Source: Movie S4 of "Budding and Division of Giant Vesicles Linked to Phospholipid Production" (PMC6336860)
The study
The authors make cell-free giant vesicles from two synthetic precursors, an alkyne-bearing lysolecithin (LH) and a short alkyl azide (AH), plus a little cholesterol. Copper(I) is meant to join LH and AH by a click reaction (CuAAC) into a two-chain phospholipid containing a triazole ring (TPC). They test how making lipid in place affects the vesicles.

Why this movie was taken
It is another example of one vesicle followed after mixing equal volumes of vesicle dispersion, LH (9 mM), AH/cholesterol (9/1 mM) and catalytic solution (copper(I) chloride 10 mM, ascorbic acid 20 mM) in a sealed chamber at 22–25 °C. Single-panel phase contrast, 40× objective, no fluorescent marker; the vesicle's outline is its membrane. The printed clock appears to read hours:minutes:seconds:frames, from about 6 min to about 54 min; its zero is probably the mixing, but this is not stated for this movie. Playback may not be continuous in real time. Scale bar 10 µm.

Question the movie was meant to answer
Do the shape, membrane area and enclosed volume of the vesicle change over time with catalyst and precursors present, and if so how?

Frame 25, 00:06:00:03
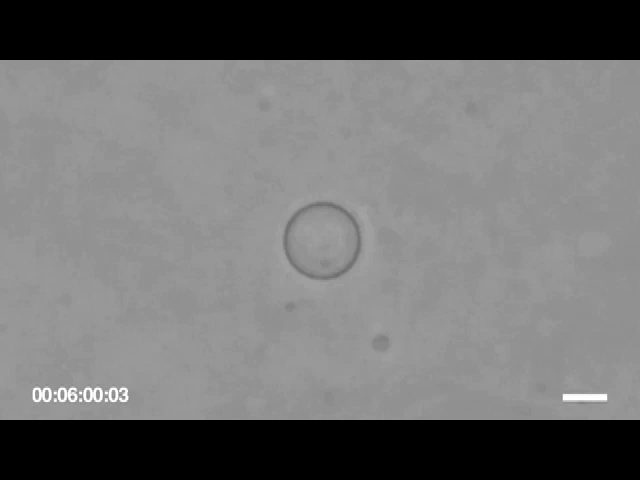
The system is a cell-free giant vesicle: a closed lipid membrane around an aqueous lumen, with no proteins or cytoskeleton to shape it. The single-chain precursors LH and AH can partition into such a bilayer; copper(I), kept reduced by ascorbate, should join them into the two-chain phospholipid TPC, which stays in the membrane far better than the soluble lysolipid. Bilayers stretch only a few percent before rupturing, so real area growth needs inserted lipid, whereas volume changes only as fast as water and solutes cross. The experiment asks which outpaces the other: excess area would make the vesicle floppy, elongated or budded, while matched uptake of water would let it swell as a sphere.

At about 6 min the vesicle is still a smooth sphere about 16.7 µm across along its dark contour, giving about 870 µm² of membrane and 2,420 µm³ of lumen. With its outline circular and no visible undulation, it has little spare area for its volume, so any later non-spherical shape would require added membrane or lost volume. The single thin contour suggests one or a few bilayers, though phase contrast cannot settle lamellarity. Small bodies nearby, and one overlapping the lumen, are probably lipid aggregates or small vesicles. If the clock starts at mixing, some reaction may already have occurred, unseen here.

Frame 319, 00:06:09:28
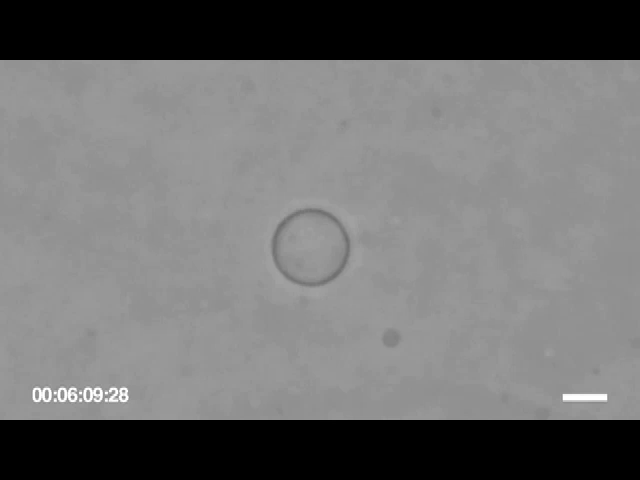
The vesicle neither grew nor deformed measurably over these ten seconds. It stays a smooth sphere about 17 µm across, so membrane area and enclosed volume are both unchanged within reading error, roughly 2% for area and 3% for volume. That does not argue against TPC synthesis: even if the membrane doubled its area steadily over the 48 minutes recorded, it would gain only about 0.3% here, too little to see. The interval does serve as a baseline, showing a membrane with no visible undulations or spare area.

The vesicle shifts by about 3 µm, probably by Brownian motion and slow flow in the chamber. One or two faint bodies wander within its outline but remain there as it moves, which makes it more likely that they are trapped in the lumen, perhaps as small vesicles or lipid aggregates, although a body just above or below the vesicle is not excluded. The particles outside drift and go in and out of focus; none is seen to fuse with the membrane.

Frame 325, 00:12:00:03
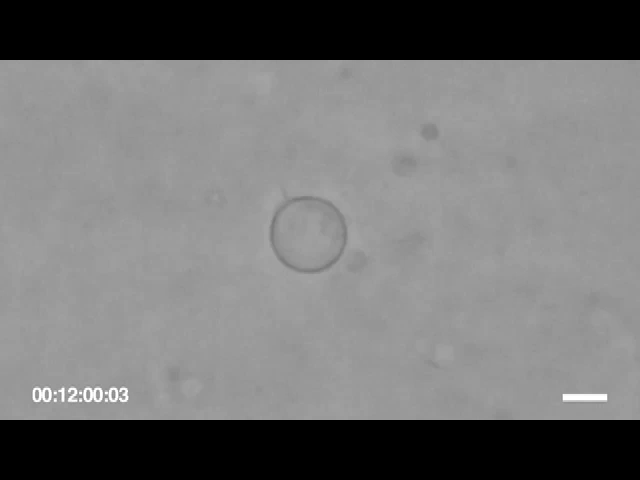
Between about 6 and 12 min the vesicle keeps its size and its round body, so net growth is either slow or not yet reaching the main membrane. Its diameter is still about 17 µm, the small apparent decrease being within reading error. Steady doubling of area over the recording would already have added about 12%, visible as a 6% wider sphere had water entered to match, or as a floppy shape had it not.

One thing is new: a thin projection about 2 µm long stands out from the upper left membrane. It may be a membrane tubule, a form in which bilayers can store excess area, especially when lipid or lysolipid inserts mainly into the outer leaflet. A tubule this size would hold well under 1% of the membrane, so it would not alter the sphere. An attached lipid strand is equally possible. Faint, irregular bodies still overlap the lumen, now more extensive on the right, but focus has changed, so neither they nor the thinner contour shows membrane remodelling.

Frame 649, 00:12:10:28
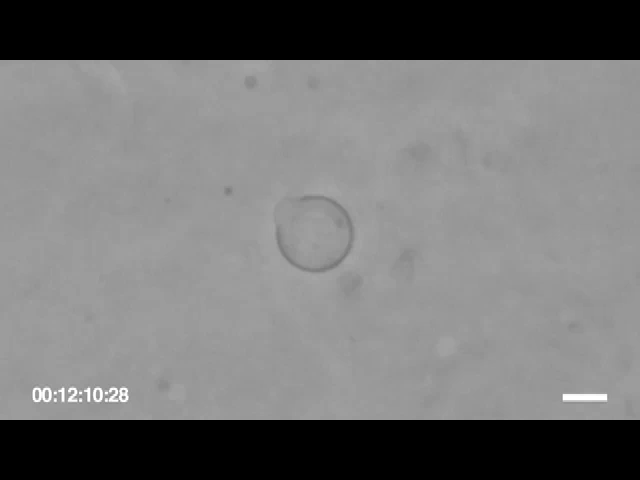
The vesicle loses its circular outline: over about ten seconds a rounded cap comes to stand out where the projection had been. The projection itself comes away within about a second and then hovers a few micrometres off the membrane, so it was more likely a loose lipid strand than a tubule storing area. The membrane is first slightly angular there, within about two seconds; its strong contour then fades between about 12:04 and 12:08 over an arc of about 7 µm, leaving a faint cap about 2 µm beyond the original circle.

The cap needs about 3% more area and 2.5% more volume than the sphere. Made within seconds at constant total volume, it should narrow the body by about 0.15 µm, yet the body narrows by only 0.03-0.07 µm from 16.65 µm, supplying about a third of that. Part of the cap may therefore already have existed above or below and turned into profile, and focus also changes here. A sudden release of stress built up earlier by lipid insertion remains possible.

The cap's contour is much fainter than the rest and meets it at a kink. Probably the vesicle has several bilayers, and the outer ones have opened, letting an inner one push through. A membrane domain of different composition, or an adhering vesicle, remains possible.

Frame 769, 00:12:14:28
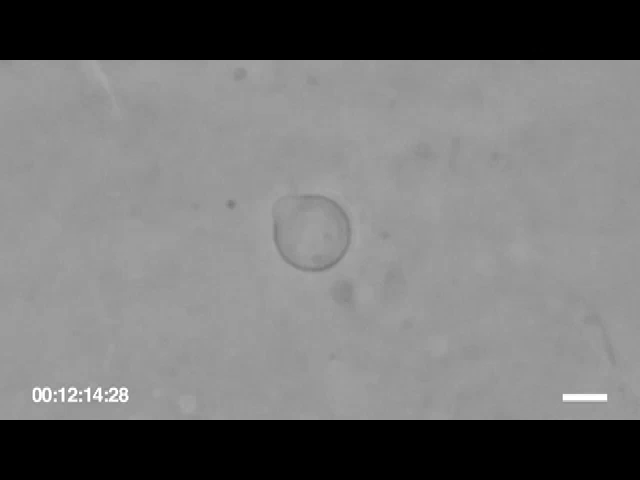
The vesicle settles into its new shape rather than continuing to bulge. Over these four seconds the cap stays about 2 µm beyond the original circle, the gap in the strong contour stays 6-7 µm wide and the body stays about 16.6 µm across, so neither area nor volume changes measurably. A quick appearance followed by a hold fits either release of stored stress or an existing cap that has finished turning into profile better than steady lipid supply, although synthesis over four seconds would be invisible anyway.

The cap remains fainter than the rest, but its junction softens, giving a blunt teardrop outline; slight defocus may contribute. If outer bilayers have opened over an inner one, line tension at the open rim should tend to reclose it. Lysolipids might lower that edge energy, so LH could be helping the gap persist, but this is a guess. A domain of different composition remains possible.

Bodies within the outline shift toward the bottom of the vesicle without leaving it, again suggesting a fluid lumen that still holds its contents.

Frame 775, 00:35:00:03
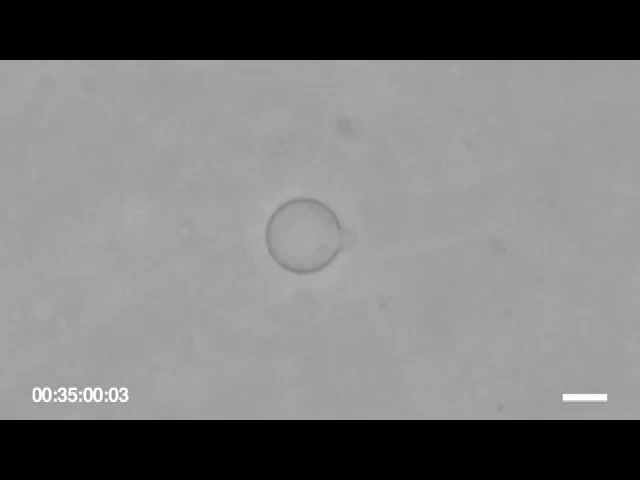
The vesicle has lost volume: over the unseen 23 minutes its body narrows from 16.6 to 16.3 µm, a drop of about 4% in area and 6% in volume that is small but well beyond the scatter of about 0.03 µm. Steady doubling of area over the recording would instead have made a sphere about 21-22 µm wide by now.

The earlier broad cap is gone, and a narrower, very faint bulge stands on another side, about 5 µm wide at its base and 3.5-4 µm tall. It adds back roughly 4% of area but only 2% of volume, so visible membrane is about what it was at the start while enclosed volume is about 4% lower. Lost water, not added lipid, is thus enough to pay for the bulge; TPC made and lost in balance, or hidden in inner layers, would not show. What drew the water out is not reported; an osmotic difference after mixing or leakage through a lysolipid-loaded membrane are guesses.

The main contour is interrupted over 3-3.5 µm at the bulge's base, strengthening the idea of an inner bilayer pushing through opened outer ones. The vesicle may have rotated while the old cap narrowed, or the old opening may have resealed and a new one formed; these frames cannot decide. The lumen looks clearer, but bodies may have left focus rather than been expelled.

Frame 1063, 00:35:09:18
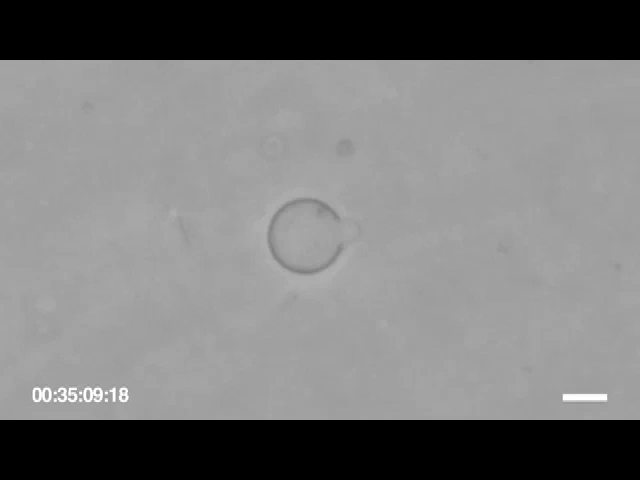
The vesicle holds its small outgrowth through these nine seconds without growing. The body stays about 16.3 µm across, and the bulge still stands about 4 µm beyond it. The bulge becomes clearer mainly in the last few seconds, when a gap of about 5 µm in the body's strong contour shows at its base, bridged outside by a thin, faint rounded membrane. With almost no contour visible across this mouth, the lumen probably continues into the bulge, which weakens the idea of a separate adhering vesicle and further favours an inner bilayer protruding through opened outer ones. A membrane domain remains possible.

The bulge also shifts around the rim by about 10-15°, from slightly below to slightly above the vesicle's midline. Slow rotation by flow or Brownian motion would explain this and could bring the opening into profile, so its apparent widening need not be real. Such rotation also makes it more plausible, though unproven, that this is the earlier cap, moved and narrowed.

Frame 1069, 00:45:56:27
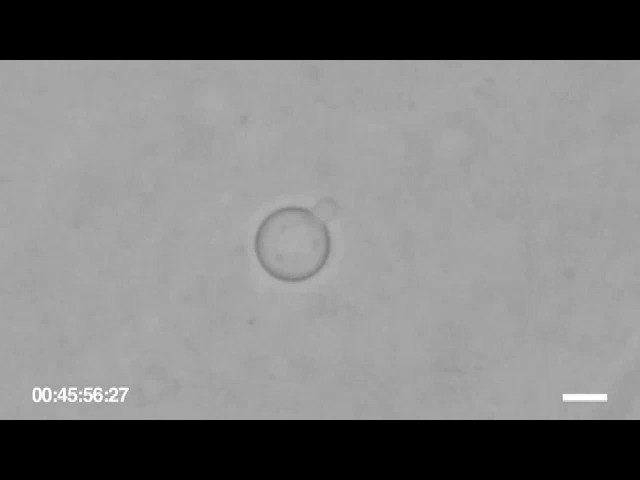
Over the roughly 11 minutes not shown, the vesicle rounds its outgrowth from a shallow bulge into a bud while the body gives up more of its size. The bud is now almost a small sphere, about 4.5-5 µm across and standing 5-6 µm beyond the body, while the interruption in the body's strong contour has narrowed from about 5 to about 3 µm. If inner bilayer is protruding through opened outer ones, line tension at their rim would probably pinch the base, and a narrower neck with a rounder bud is what that predicts.

The body narrows from 16.3 to 16.1 µm, losing about 2-3% of its area and 4% of its volume. The bud gains about as much membrane as the body loses, so body and bud together still carry the roughly 870 µm² of the original sphere, while their combined volume is about 7% below it. Budding here is thus explained by area moving from body to bud as water leaves, and TPC synthesis is not required.

A weak line may now cross the base, which partly reopens the possibility of an adhering vesicle; fission is not shown. The bud sits farther round the rim, consistent with continued rotation. Small bodies reappear within the outline, supporting focus rather than expulsion as the cause of the earlier clear lumen.

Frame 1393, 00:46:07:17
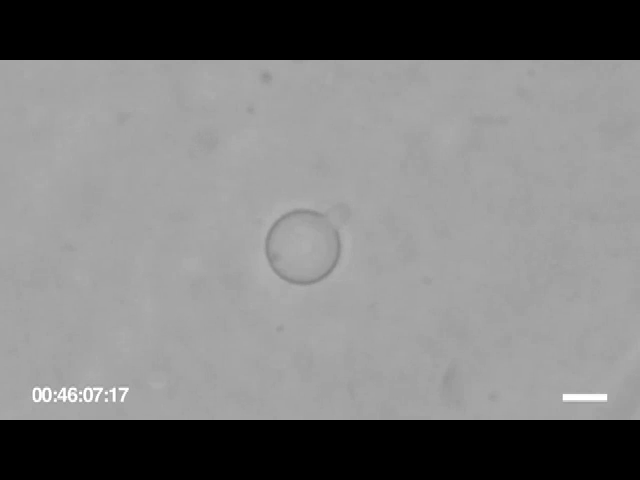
The vesicle holds its budded shape for these eleven seconds, with no measurable growth, resorption or fission. The body stays about 16.1 µm across and the bud about 4.5-5 µm, so neither area nor volume changes within reading error. The bud's brief fading and apparent stretching coincide with the whole vesicle losing contrast, then reverse, so they reflect focus rather than membrane remodelling.

Bud and body drift together by about 2 µm, while the bud wobbles only about 5-10° around the rim without net rotation. They are therefore firmly joined, but a strongly adhering vesicle would move the same way. The strong contour stays interrupted over about 3-3.5 µm at the base, though a weak line, about a third as dark as the rest, persists across it. A narrowed neck seen slightly blurred would leave such a trace, and so would a membrane closing off the bud, so the frames do not settle whether the two lumens are continuous.

A small body moves a few micrometres toward the lower left membrane without crossing it, again consistent with a fluid, closed lumen.

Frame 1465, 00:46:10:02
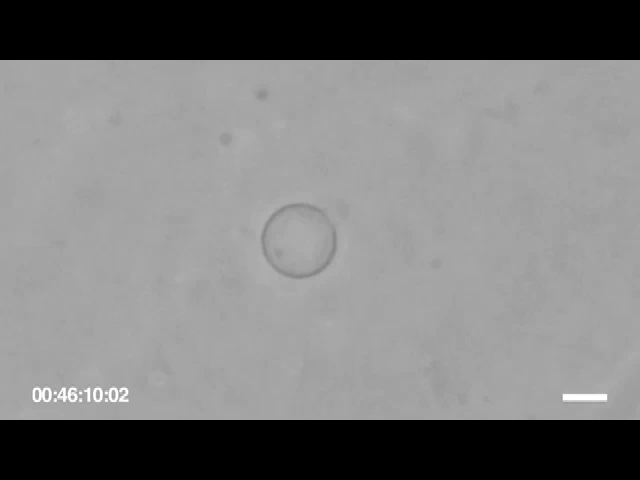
The vesicle appears to be tightening the neck of its bud, the first change here that resembles the approach to fission. Over about two and a half seconds the gap in the body's strong contour narrows from about 3.4 to 1 µm without fully closing, since the contour there recovers only to about half its normal strength. The bud fades and seems to shrink from about 5 to 3.5-4 µm, leaving a faint rounded body just outside; its visible centre lies up to 1 µm farther from the body, partly because its inner half fades.

Line tension at the rim of opened outer bilayers would probably draw the hole shut, constricting the inner bilayer until it is cut or partly retracts. A bud rotating out of profile could also hide the gap, but its centre should then shift inward, and the body's contour stays fairly sharp. A continuing neck or thin tether may still join the two, so separation is unproven.

The body remains about 16.1 µm across, so reclosure needs no new TPC. The small body inside remains within the outline.

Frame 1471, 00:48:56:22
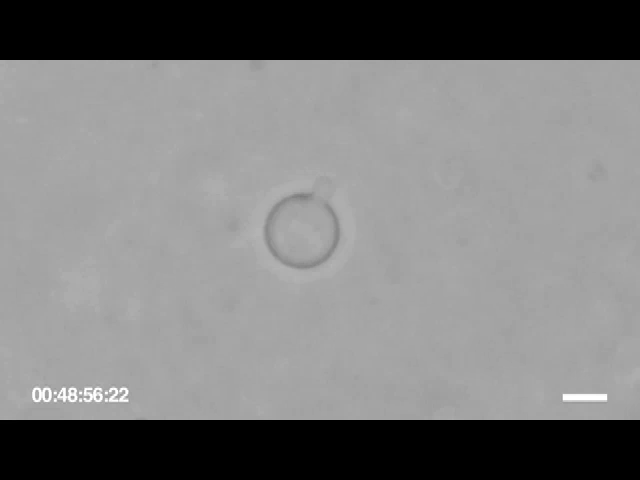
The vesicle still carries its bud after nearly three unseen minutes: a bud about 4.5-5 µm across stands about 5 µm beyond the body, over a plain gap in the strong contour. The narrowing seen at 46:10 was therefore reversible, or was the neck tilting out of profile with some defocus. Detachment followed by a new bud is less economical but not excluded.

The strong contour now ends abruptly on both sides of a mouth about 2.7 µm wide, compared with about 3.4 µm before the 46:10 narrowing. On one side of it the contour is thickened over several micrometres, as if membrane were gathered or folded beside the opening. Both fit inner bilayer protruding through opened outer ones, with rim line tension perhaps slowly tightening the neck. The bud lies about 20-25° farther round the rim, consistent with continued rotation.

The body remains about 16.1 µm across and the bud has not enlarged, so no growth is visible. TPC may still have formed, but any excess area could be hidden in stacked inner bilayers.

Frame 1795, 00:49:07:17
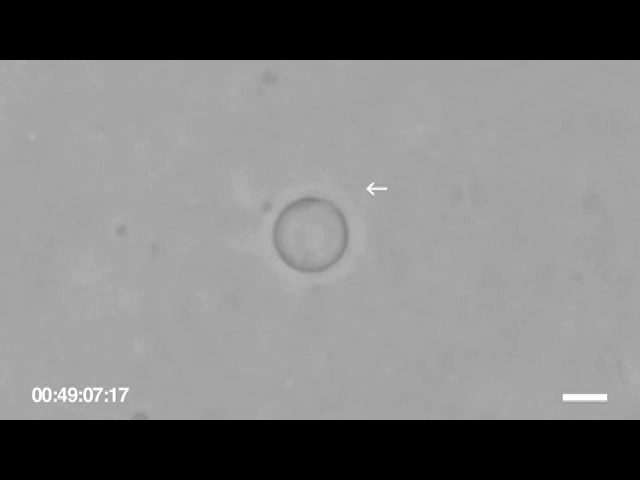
The vesicle most likely releases its bud here, completing a division into very unequal parts. For about two seconds the bud stands over its mouth in the strong contour. Between about 48:58 and 48:59 that gap narrows and closes, and the contour then recovers to about three-quarters of its normal strength and stays closed to 49:07.

The bud does not vanish. It fades, and at about 49:01-49:03 a faint body 3-3.5 µm across shows where the authors' arrow points, centred about 12.5 µm from the vesicle's centre compared with about 11 µm before. Two or three micrometres of clear medium now separate it from unbroken membrane. It then dims to a smudge as it leaves focus. This is what release, rather than retraction, would look like, although a tether too thin to see could still join the two.

Line tension closing the outer bilayers' rim would probably squeeze the inner neck until it parts. The body stays about 16.1 µm across, as expected if the membrane in the bud had already left the body while the bud grew. Division therefore needs no further lipid at this moment and does not by itself show TPC synthesis.

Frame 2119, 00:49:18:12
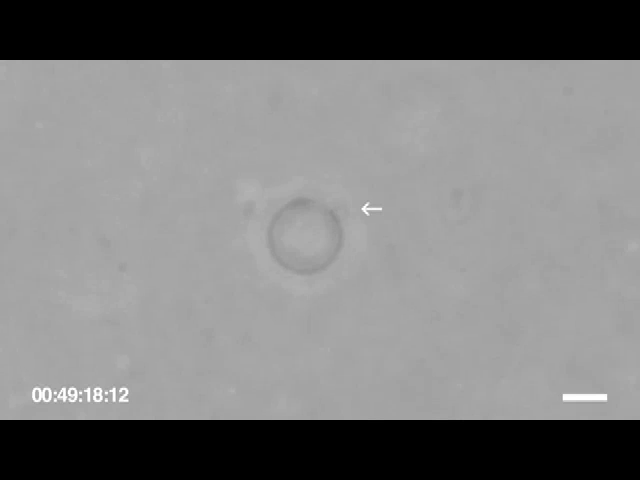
The vesicle now has its bud beside it as a separate-looking daughter. Between about 49:10 and 49:13 the daughter comes back into focus as a faint disc about 4 µm across, first centred about 13-13.5 µm and then about 12 µm from the vesicle's centre, with a strip of medium between it and a closed contour. It moves about 20° round the rim here, and about 40° in all since 49:02, while the thickened patch in the vesicle's own membrane stays put or turns slightly the other way. A bud held by a short neck would turn with the membrane, so this independent movement is good evidence of separation, though a long, invisible tether would allow it.

By 49:16-49:18 the daughter has drifted back until it nearly touches the membrane, about 10.5 µm from centre to centre. The contour weakens to about half strength over an arc near the old mouth, but not where the daughter lies, and it never reopens as plainly as before. Overall contrast also falls, so this may be defocus over a thinner resealed area rather than reopening.

The body measures about 16 µm across, with no measurable growth, and a small body still moves within its outline.

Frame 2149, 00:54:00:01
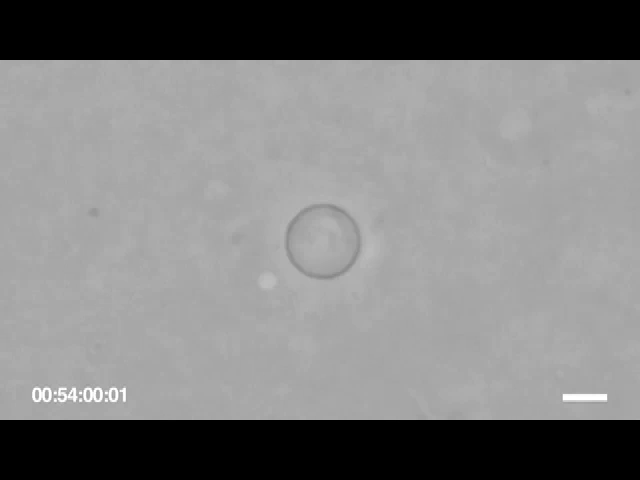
The vesicle still has its daughter beside it at about 49:19 and has none in profile by 54:00. In the second before the break, a faint rounded membrane 3.5-4 µm across lies almost in contact with the body, its centre about 10.5 µm away, over a small dark spot on the contour that may be a contact point or a residual link. Nearly five minutes are then not shown, so how the two finally parted, or whether the daughter moved above or below, is not recorded.

At 54:00 the strong contour is sharp, circular and unbroken all round, with no weak arc left at any mouth. Outer bilayers whose rim was drawn shut by line tension would look like this. A bright body about 4 µm across nearby cannot be identified as the daughter, which had looked faint rather than bright.

The body is about 16.1 µm across, against 16.7 µm at 6 min. It has lost about 6% of its area, roughly the membrane of one sphere 4-4.5 µm wide, and about 9% of its volume, several times what such a sphere holds. Membrane shed in the bud plus water lost from the lumen account for this; TPC synthesis may have contributed, but this movie cannot show that.

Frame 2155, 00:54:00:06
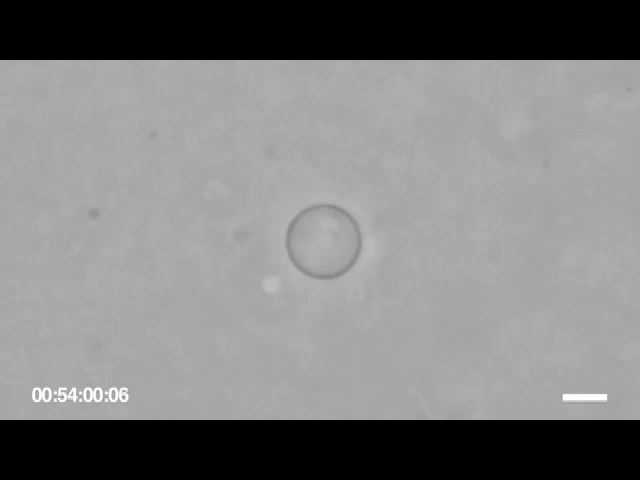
The vesicle does not visibly change in these five frames, about 0.2 s if the clock runs in real time. Its membrane remains a sharp, unbroken circle about 16.1 µm across with no bud in profile, so the closed state seen at 54:00 persists. So short an interval cannot test growth or TPC synthesis.

The nearby bright body moves about 1 µm while the vesicle shifts only about 0.2-0.3 µm, so the two are not rigidly joined as the bud and body were. It slides roughly sideways, with its centre staying about 16 µm from the vesicle's centre. A long, invisible tether could allow that, but one step is weak evidence for it. If the timing is real, the step is large for Brownian motion of a 4 µm sphere. The body may be a smaller particle enlarged by defocus, or may be carried by local flow, so it still cannot be identified as a shed daughter.

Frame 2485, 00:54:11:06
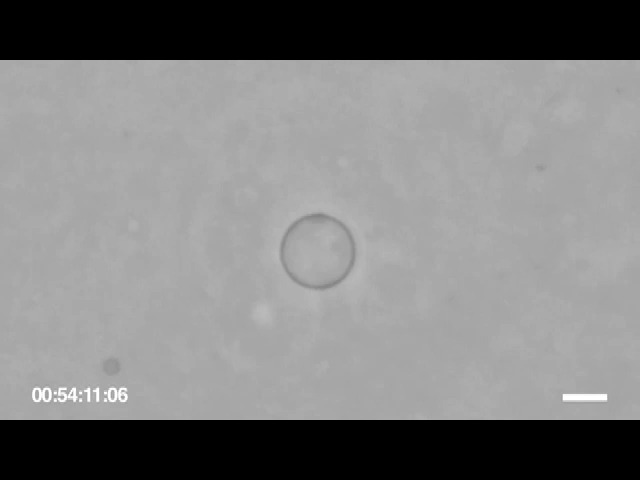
The vesicle stays a closed sphere with no bud in profile for these eleven seconds, and its diameter remains about 16.1 µm, so neither area nor volume changes measurably. Its outline softens at about 54:02 and blurs strongly at 54:03-54:04, then returns unbroken, which is a pass through focus, not membrane remodelling. That pass shows no bud joined to the body, making a hidden bud less likely, but small bodies overlapping the lumen still prevent excluding one.

The authors' arrow points to a faint, roughly round body about 4 µm across, clearest at about 54:02, centred about 13 µm from the vesicle's centre and so some 3 µm off its membrane. Its size and low contrast match the earlier daughter, which makes it a good candidate, but its origin across the unseen minutes is untraced and a smaller body lies beside it.

From about 54:07 a thickened patch turns into profile at the top of the contour, resembling the one that flanked the bud's mouth at 48:56. If it is the same patch, the old mouth should lie close by, and the contour there is closed.

The bright body moves in from about 16 to 14-15 µm and then out to about 18.5 µm from the vesicle's centre, as a free particle in slow flow might. Separation of bud and body is supported, though the final parting was not recorded.

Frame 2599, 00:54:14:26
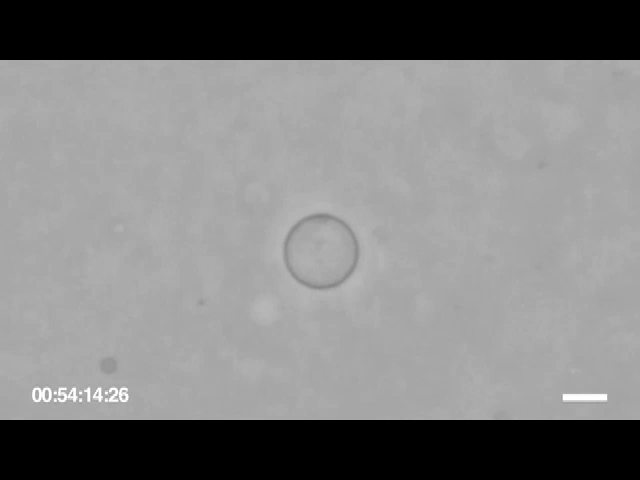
The vesicle keeps its closed, spherical state through these nearly four seconds: its contour stays unbroken, no bud stands outside it, and its diameter remains about 16.1 µm, so no growth or volume change is measurable.

The membrane still carries the slightly thicker patch at the top, roughly 4 µm wide and inside the contour, which stays in place while fading a little. A similar patch lay beside the bud's mouth at 48:56, so it may be membrane gathered where outer bilayers opened and later resealed. Lipid lying against the membrane is an alternative, and the identity of the two patches is a guess.

A small body moves about 4 µm from the upper right of the lumen toward its centre, a step Brownian motion in a fluid interior could produce.

The bright body outside stays 18-19 µm from the vesicle's centre as both drift slightly, so its earlier retreat has paused. Its broadening suggests defocus, and nothing links it to the faint daughter seen earlier.

